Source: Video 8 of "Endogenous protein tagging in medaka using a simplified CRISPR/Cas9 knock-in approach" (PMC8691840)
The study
The authors insert fluorescent protein sequences into genes of the medaka fish (Oryzias latipes) by CRISPR/Cas9, so that proteins are tagged at their own genomic locus, and give a first description of the resulting knock-in lines in living embryos.

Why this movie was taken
It is part of the initial description of the cell adhesion line, cdh2-eGFP. Cadherin 2 (N-cadherin) is a transmembrane cell-cell adhesion protein; here eGFP is fused to its C-terminus, so the signal (single panel, greyscale, brighter means more tagged protein) reports where the endogenous protein is. The view is of the dorsal side of a living embryo at the 12-somite stage; no experimental perturbation is described. The line was imaged on a light-sheet (SPIM) microscope with a 30x objective; whether each frame is a projection or a single plane is not stated. The printed clock, in minutes, runs from 00:00 to 14:00, with about 15 distinct frames, so roughly one per minute. Scale bar 30 µm. n = 2 embryos.

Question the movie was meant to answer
Where is endogenous Cdh2 found on the dorsal side of the embryo at this stage, and does its distribution change over minutes, and if so how?

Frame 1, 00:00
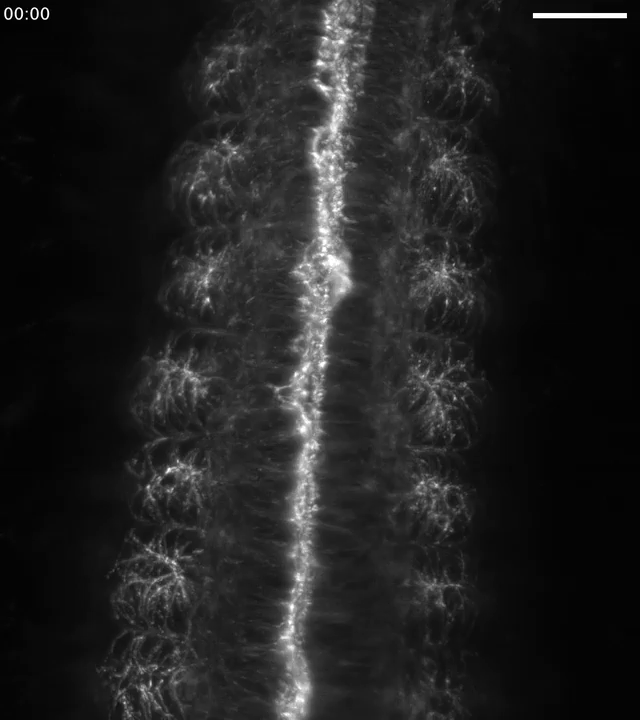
This is the trunk of a medaka embryo, where the neural primordium (neural rod or early tube) lies between two rows of somites. Cadherin 2 binds Cadherin 2 on neighbouring cells and couples to actin through catenins, so its position shows where cells grip each other. In other teleosts, the neural primordium starts solid, its cells polarise toward the midline, and apical junctions assemble there before a lumen opens. Paraxial cells meanwhile become epithelial, with apical ends facing each somite's centre.

Both tissues already appear polarised. Cdh2-eGFP is concentrated in a punctate midline band, probably the apical junctions where the left and right neuroepithelial cells meet. Faint transverse lines on either side fit the lateral membranes of elongated cells, which carry much less protein. No continuous lumen is evident. The band widens locally into a smoother bulge and sends out a small forked extension, perhaps around rounded or rearranging cells, though one frame cannot settle this.

In each somite, bright puncta gather centrally and membranes radiate outward, a rosette consistent with apical enrichment. Weakly labelled gaps separate successive somites.

The movie asks whether this pattern holds or remodels over 14 minutes, in an unperturbed embryo with Cdh2 tagged at its own locus.

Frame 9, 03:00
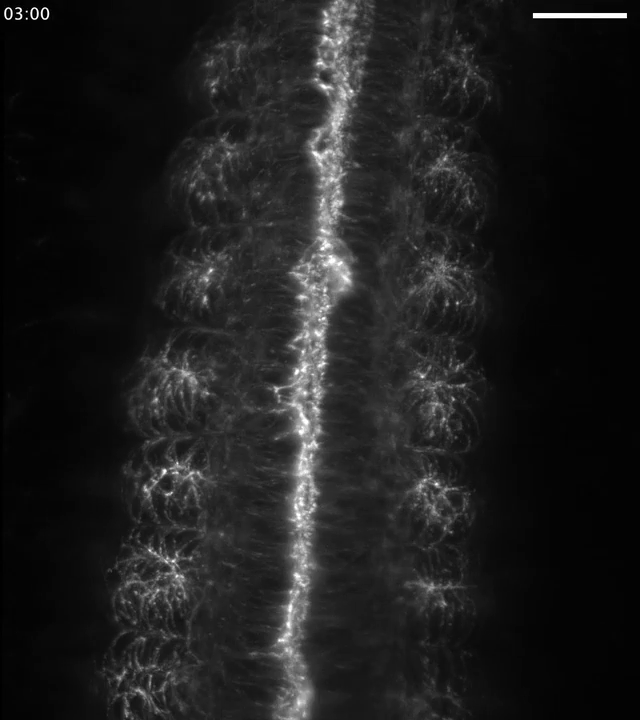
The adhesion architecture holds while individual contacts shift within it. The midline Cdh2 band keeps its course and approximate width, and the somites remain separate rosettes, so neither tissue changes its overall polarity in three minutes.

Local changes are clearest along the midline. Near the second somite pair (I take this end as anterior; the head direction is not marked), the side loop opens into a more distinct ring around a weakly labelled space about 5 µm across. The larger bulge becomes more compact as its smooth tail retracts, and the fainter dome beside it becomes clearer, its edge lying about 1.5 µm further out. Beside the persistent fork, a very faint rounded outline can be made out from 01:00. Neuroepithelial cells usually round up at the apical surface to divide, which could produce such outlines, but without a nuclear marker small cavities or local cell rearrangement remain possible.

In one posterior somite, a transverse row of contacts present from the start straightens and sharpens, perhaps under apical actomyosin tension. In the third somite on the bulge's side, two sharp puncta about 4 µm apart stay almost in place throughout, so these Cdh2 structures last for minutes.

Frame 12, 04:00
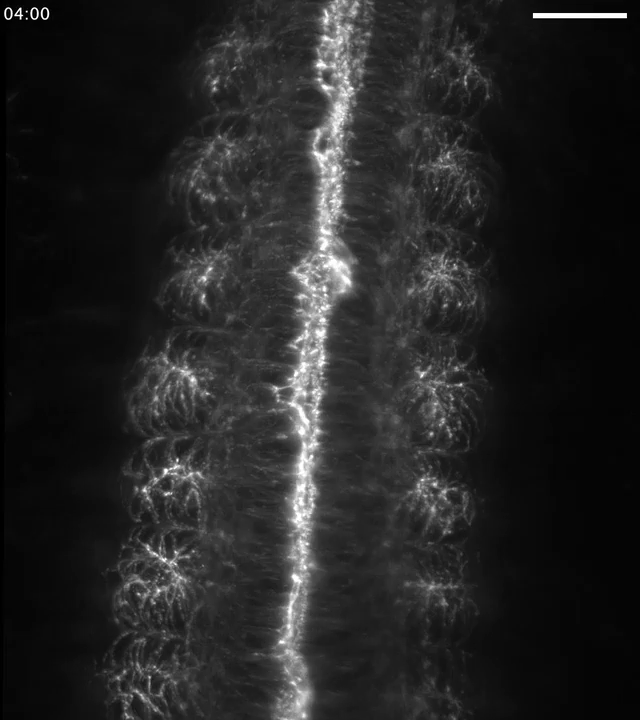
The neuroepithelium and somites keep their polarity while junctions shift only slightly within a minute, so Cdh2 adhesion here is stable at tissue scale and mostly stable at single contacts. Beside the second somite pair, the midline ring stays open with its space about the same size, its outer wall drawing less than 1 µm toward the midline. A cell outline being deformed or a small cavity would both fit. The larger bulge persists with its fainter dome, while on the opposite side of the midline the Cdh2 contacts form a clearer pointed mesh. The whole field, background included, is brighter than a minute ago, so this is not evidence of more Cdh2.

Just posterior to the persistent fork, the Cdh2 strand seen since the start remains continuous, which suggests a long-lived contact between neighbouring apical faces.

In one mid-trunk somite, a small central ring of contacts stays open around its weakly labelled space, probably a group of apical cell faces held together. The transverse row in the posterior somite also remains, so these rosette patterns outlast a momentary fluctuation.

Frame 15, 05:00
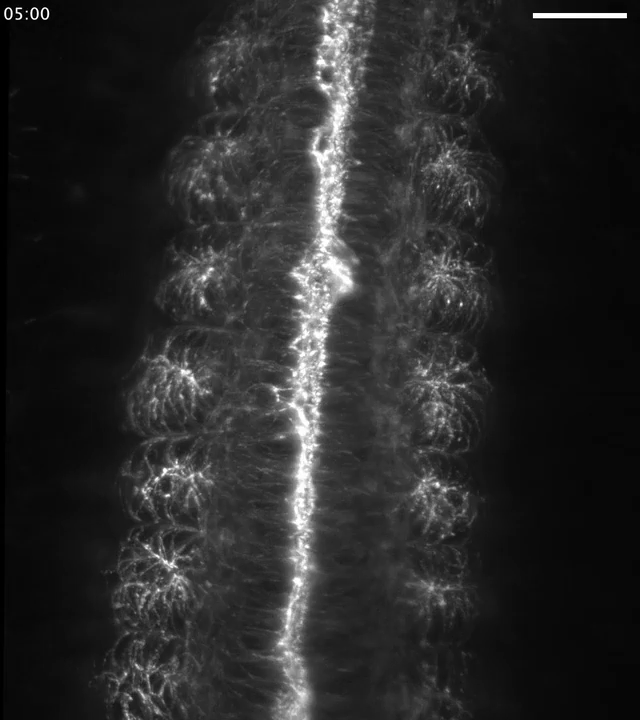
The neuroepithelium keeps its apical Cdh2 band while the cell beside the persistent fork becomes easier to make out. The very faint outline of earlier minutes is now a clear, thin, curved membrane extending laterally from the fork and partly enclosing a weakly labelled, rounded area roughly 10-12 µm across. The fork is therefore probably the apical side of a rounded cell's outline, which fits a neuroepithelial cell rounding near the midline, perhaps for mitosis. Because hints of the outline came earlier and the whole field is now brighter, rounding need not have begun in this minute. No division is visible. The strand just posterior to the fork stays continuous, while the anterior ring and the bulge with its dome persist.

In the somites, the rosettes hold. The transverse row in the posterior somite remains, with its medial focus still the brightest point, and the mid-trunk ring remains open. In a somite across the midline, an oblique row of contacts separates from the cluster below it, on the edge of a weakly labelled oval, probably as apical faces or a cell between them change shape.

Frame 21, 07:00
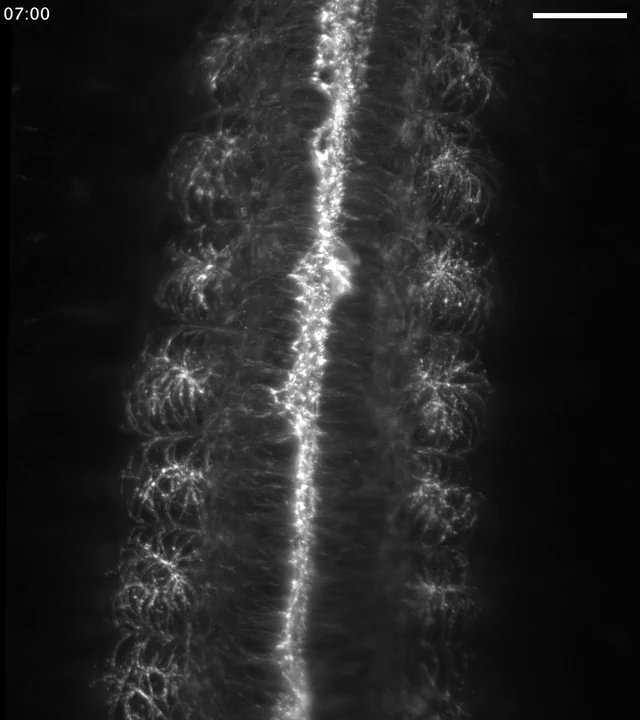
The neuroepithelium is reworking its apical adhesions beside the rounded cell, while its midline polarity holds. Over the first minute the smooth Cdh2 strand just posterior to the fork stays continuous; by the second it has broken into puncta, and the weakly labelled gap between fork and band has filled with a fine punctate mesh. The band is therefore locally broader and the fork sits on a wider base. Contacts elsewhere change less in this minute, which favours a local redistribution of junctional clusters as neighbouring apical faces change shape, although one of those faces tilting could contribute.

The thin membrane beyond the fork now closes almost fully around a rounded area about 10 µm across. Its persistence supports a real cell outline, but there is no visible cleavage, so mitosis remains unproven.

The anterior ring persists, and the bulge keeps its bright mass and dome. In the somites, the rosettes persist, and the transverse row in the posterior somite is still there, so it is a lasting arrangement. Across the midline, the weakly labelled oval beside the oblique row remains.

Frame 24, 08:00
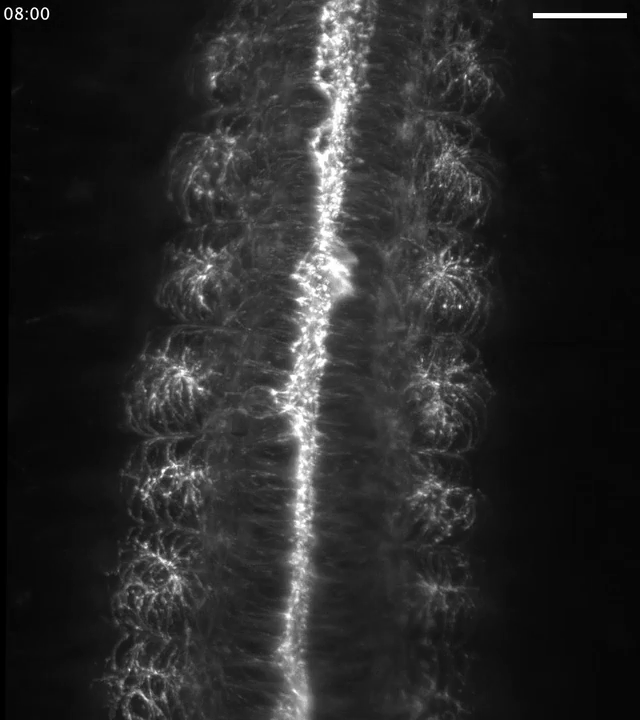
The neuroepithelium keeps its apical Cdh2 band while contacts around the rounded cell are redrawn. The short strand on the posterior side of the fork's base now meets the cell's outline, so the cell appears attached to the band by two arms. The outline itself keeps the size and rounded shape of a minute ago, about 10-11 µm across, so the change is in its contacts with the band rather than in the cell body. The mesh that filled the fork's base is probably being gathered into discrete contacts, although a small tilt could also join the second arm to the outline. No cleavage furrow is visible, so division remains unproven.

At the bulge, the bright mass and fainter dome persist; the field is brighter and the mass partly saturated, so apparent merging of its streaks says little about adhesion. The anterior ring stays open.

The somites keep their rosettes. Across the midline, the oval beside the oblique row now has a clear rim, probably a rounded cell or small gap. In the third somite on the bulge's side, the two puncta away from the rosette centre remain where they began; they may be adhesion clusters or slow-moving Cdh2-containing vesicles.

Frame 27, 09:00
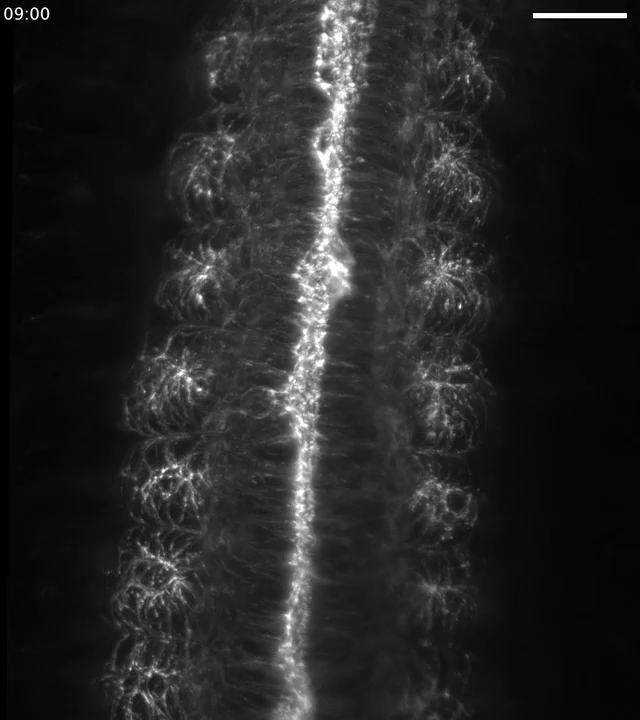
The neuroepithelial cell beside the fork keeps its rounded form: its membrane outline is nearly circular, about 10 µm across as before, and still joins the apical Cdh2 band through the fork, while the posterior arm is shorter and less distinct. Cortical tension probably keeps the cell round while some apical adhesion is retained, as in neuroepithelial mitosis, but no furrow is visible. In zebrafish neural cells dividing near the midline, Cdh2 gathers strongly in the cleavage furrow during telophase (PMC7774892), so the tagged protein should help reveal one.

Just posterior to the anterior ring, the band narrows by 1-2 µm, perhaps as left and right apical ends align more closely. At the bulge, the dome's edge draws about 1 µm closer to the midline, and a smooth rounded patch begins to stand out between bright contacts.

In one posterior somite, a ring of contacts present from the start is at its clearest, around a weakly labelled space that is probably a rounded cell or small gap. In the third somite, one of the two puncta blurs while the other stays bright, both near their earlier places, so they are not simply transient.

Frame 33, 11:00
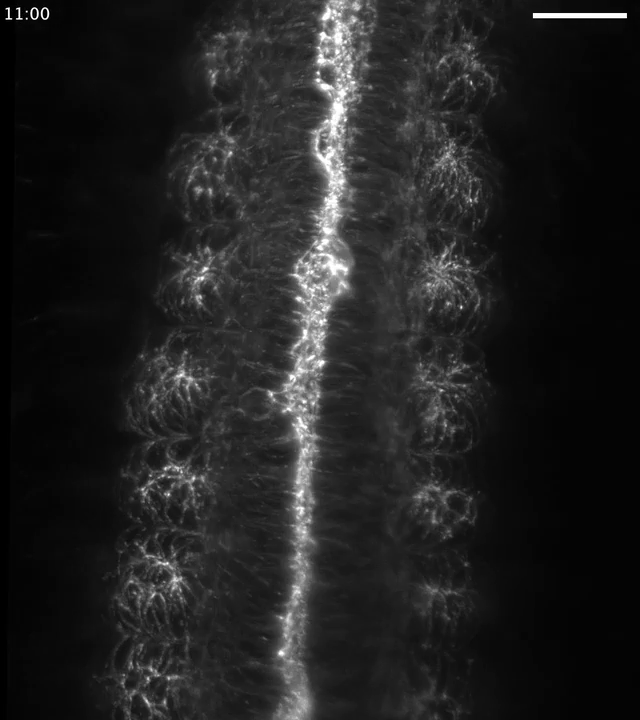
The neuroepithelium keeps its midline adhesion band while contacts at the bulge reorganise. There, streaky, packed Cdh2 opens into a coarser mesh, and a curved contact, faint before, now arches clearly across the band from one shoulder to the bright bulge. The bright mass beside it has resolved into branching strands around a smooth, rounded patch. Clusters have probably been drawn into longer junctions as apical faces change shape, though a slow change of level could also expose them. The faint dome persists.

The anterior ring's outer wall becomes a smoother, longer bow while its space keeps about the same area, consistent with a deforming cell or small cavity. The rounded cell keeps its size and its tether to the fork, although its outline is slightly more angular. It shows no furrow, so mitosis remains unproven.

In the posterior somite, the ring of contacts persists, so it is a lasting feature of that rosette. In the third somite, both puncta are distinct again in nearly the same places, which supports stable adhesion clusters or tethered vesicles over free-moving ones.

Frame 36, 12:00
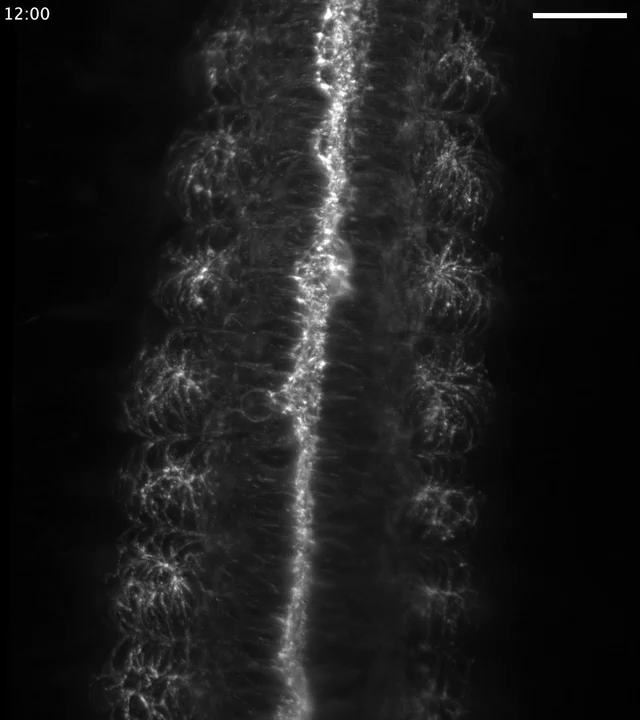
The neuroepithelium keeps its apical Cdh2 band, and the contacts drawn out a minute ago last. At the bulge, the curved contact still arches across the band and stands out from its surroundings at least as clearly as before; the branching strands, smooth rounded patch and dome also remain. The field as a whole is dimmer, background included, so the weaker look of these contacts does not mean that Cdh2 was lost. Their persistence strengthens the reading that clusters have been organised into longer junctions.

The rounded cell now shows its most complete outline so far, a smooth circle about 10 µm across, still tethered through the fork. A thin membrane runs on from its outer side, away from the midline; this could be a narrow basal process of the same cell or the lateral membrane of a neighbour. No furrow appears.

The anterior ring's outer wall looks more broken at its anterior end, but its space does not shrink. The somites keep their rosettes; the third somite beside the bulge shows straighter, clearer rays, and one of its two puncta dims while the other stays bright in place.

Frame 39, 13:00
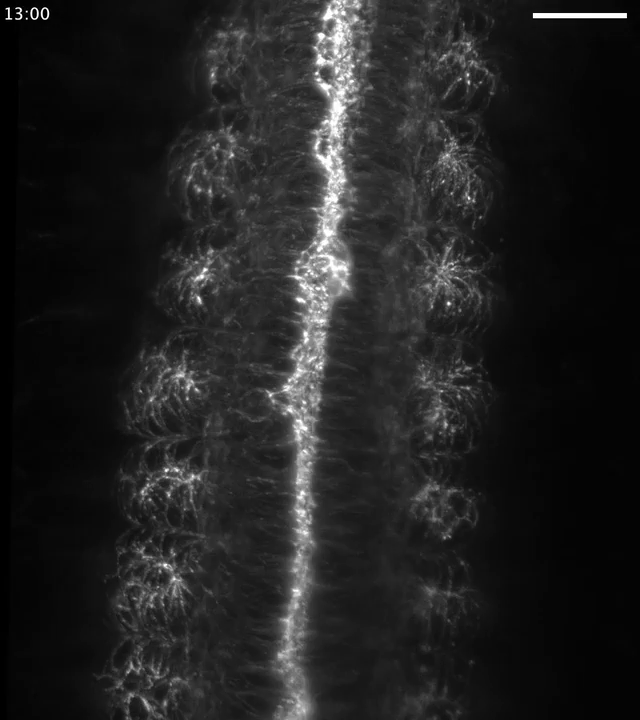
The neuroepithelium keeps its apical Cdh2 band and changes little in this minute. At the bulge, the curved contact still arches from one shoulder to the bright side over a coarser mesh, and the branching strands beside it now outline a second, smaller compartment next to the smooth patch. This is probably a set of apical faces bordered by longer Cdh2 junctions, and its persistence over three minutes favours a lasting arrangement. The dome remains.

The rounded cell keeps its circular outline, about 10 µm across, and its tether to the fork; the outline is a little fainter than a minute ago but not flatter. It shows no furrow, so a cell that is simply rounded, or one waiting in mitosis, would both fit. The field is brighter again, background included, which makes fine lateral membranes easier to see across the neuroepithelium without implying more Cdh2.

The anterior ring is sharply bounded and its space stays open. In the third somite beside the bulge, one punctum brightens in place while its partner is at its faintest, so the pair varies in brightness more than in position.

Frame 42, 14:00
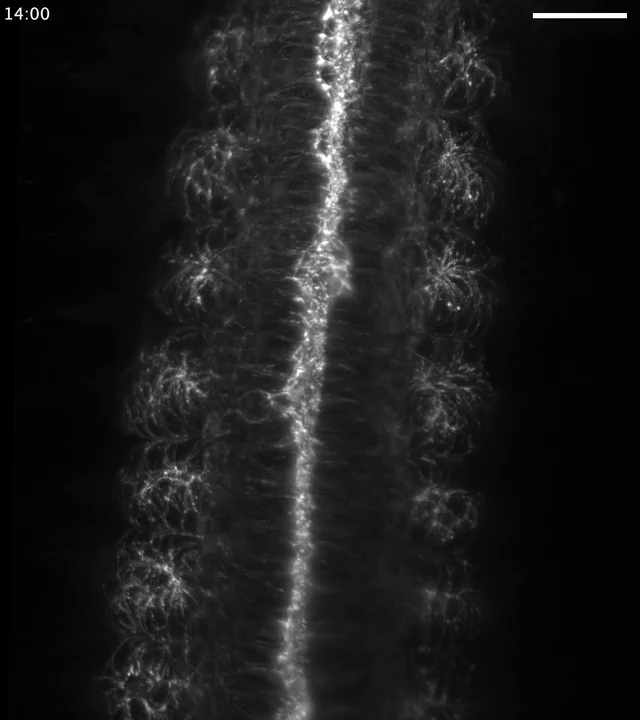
The neuroepithelium and somites end the movie with the broad adhesion pattern they began with: Cdh2 concentrated along the apical midline, about four times the signal of the flanking tissue, and at rosette centres. Over 14 minutes no continuous lumen opens and no cell visibly divides, so tissue polarity is stable on this timescale. Fine organisation has moved on, however: the band is about 2 µm narrower just posterior to the anterior ring and again further back, unchanged between, and a small weakly labelled space near its anterior end has gradually become darker. Tightening of the apical midline or a slow change of level could each contribute.

In the last minute the bulge's arching contact, branching strands and dome remain in a dimmer field. The cell beside the fork keeps its circular outline and tether. Mitotic rounding remains unproven.

In the third somite, the fainter punctum brightens again beside its partner, so the pair has kept its place for the whole movie; stable adhesion clusters or tethered vesicles would fit. One posterior somite still has its ring of contacts, while the former transverse row in the next has separated into two foci, probably a real local rearrangement.

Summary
Cadherin 2 joins neighbouring cells and couples their contacts to actin, so its position shows where tissues are held together. From 00:00 to 14:00, neuroepithelial cells concentrate Cdh2-eGFP in a midline band, probably their apical junctions, with a steady signal about four times that of the flanking tissue. Somite cells enrich it at rosette centres, with fainter membranes radiating outward. This organisation persists throughout; no continuous lumen opens and no cell visibly divides.

Fine contacts change within it, mostly gradually. By 03:00 an anterior side loop has become a clear ring, which persists. A rounded outline about 10 µm across beside the midline fork is faint from 01:00, clear from 05:00, and then keeps its size to 14:00. Between 06:00 and 07:00 the contacts at the fork's base break into a fine mesh and do not return to their first pattern. From about 09:00 the bulge's bright mass resolves into branching strands, and by 11:00 an arching contact is clear; both last to the end. The band narrows by about 2 µm at two levels but not between them. One posterior somite's transverse row splits into two foci by 14:00.

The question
The movie answers where Cdh2 is clearly, and whether it changes partly. Endogenous Cdh2 is enriched along the neural midline and in somite rosette centres, with weaker signal on lateral and radiating membranes, at 00:00 and at 14:00. Tissue-scale distribution is therefore stable over 14 minutes, while fine distribution reorganises step by step: compare the fork at 06:00 and 07:00, and the bulge at 08:00 and 11:00. In zebrafish at similar somite stages, Pard3 and ZO-1 puncta build into apical rings over hours (PMC7774892), so only a small part of such a process would be expected here. Whole-field brightness rises and falls with the background, so it cannot report Cdh2 amount. One-minute sampling and no second marker cannot exclude slow depth drift or show protein turnover. Apical identity is inferred from position and from other teleosts.

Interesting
1. The rounded cell stays tethered to the midline band by the fork, most completely outlined at 12:00. It may keep apical adhesion while rounding for mitosis, or be leaving or entering the epithelium. In zebrafish, Cdh2 marks the cleavage furrow in telophase (PMC7774892); none is seen here. The outline is fairly certain; mitosis is not. A nuclear marker and z-stacks at 10–20 s intervals would test this.

2. The midline bulge carries a smooth, faint dome on one side only, whose edge moves out by about 2 µm to 08:00 and partly back by 14:00. It could be a tilted apical face, a rounded cell or a small early cavity. I am confident it persists, but not what it is. Co-imaging ZO-1 or Par3, a membrane marker and an extracellular dye in 3D would distinguish these.

3. Two sharp puncta about 4 µm apart lie away from one somite's rosette centre in every minute from 00:00 to 14:00, varying in brightness (one blurs at 09:00, the other dims at 13:00) but moving only about 2 µm. They could be stable adhesion clusters or tethered endosomes; I am confident that they last. Rab5 or catenin co-labelling, with faster volumes, would decide.

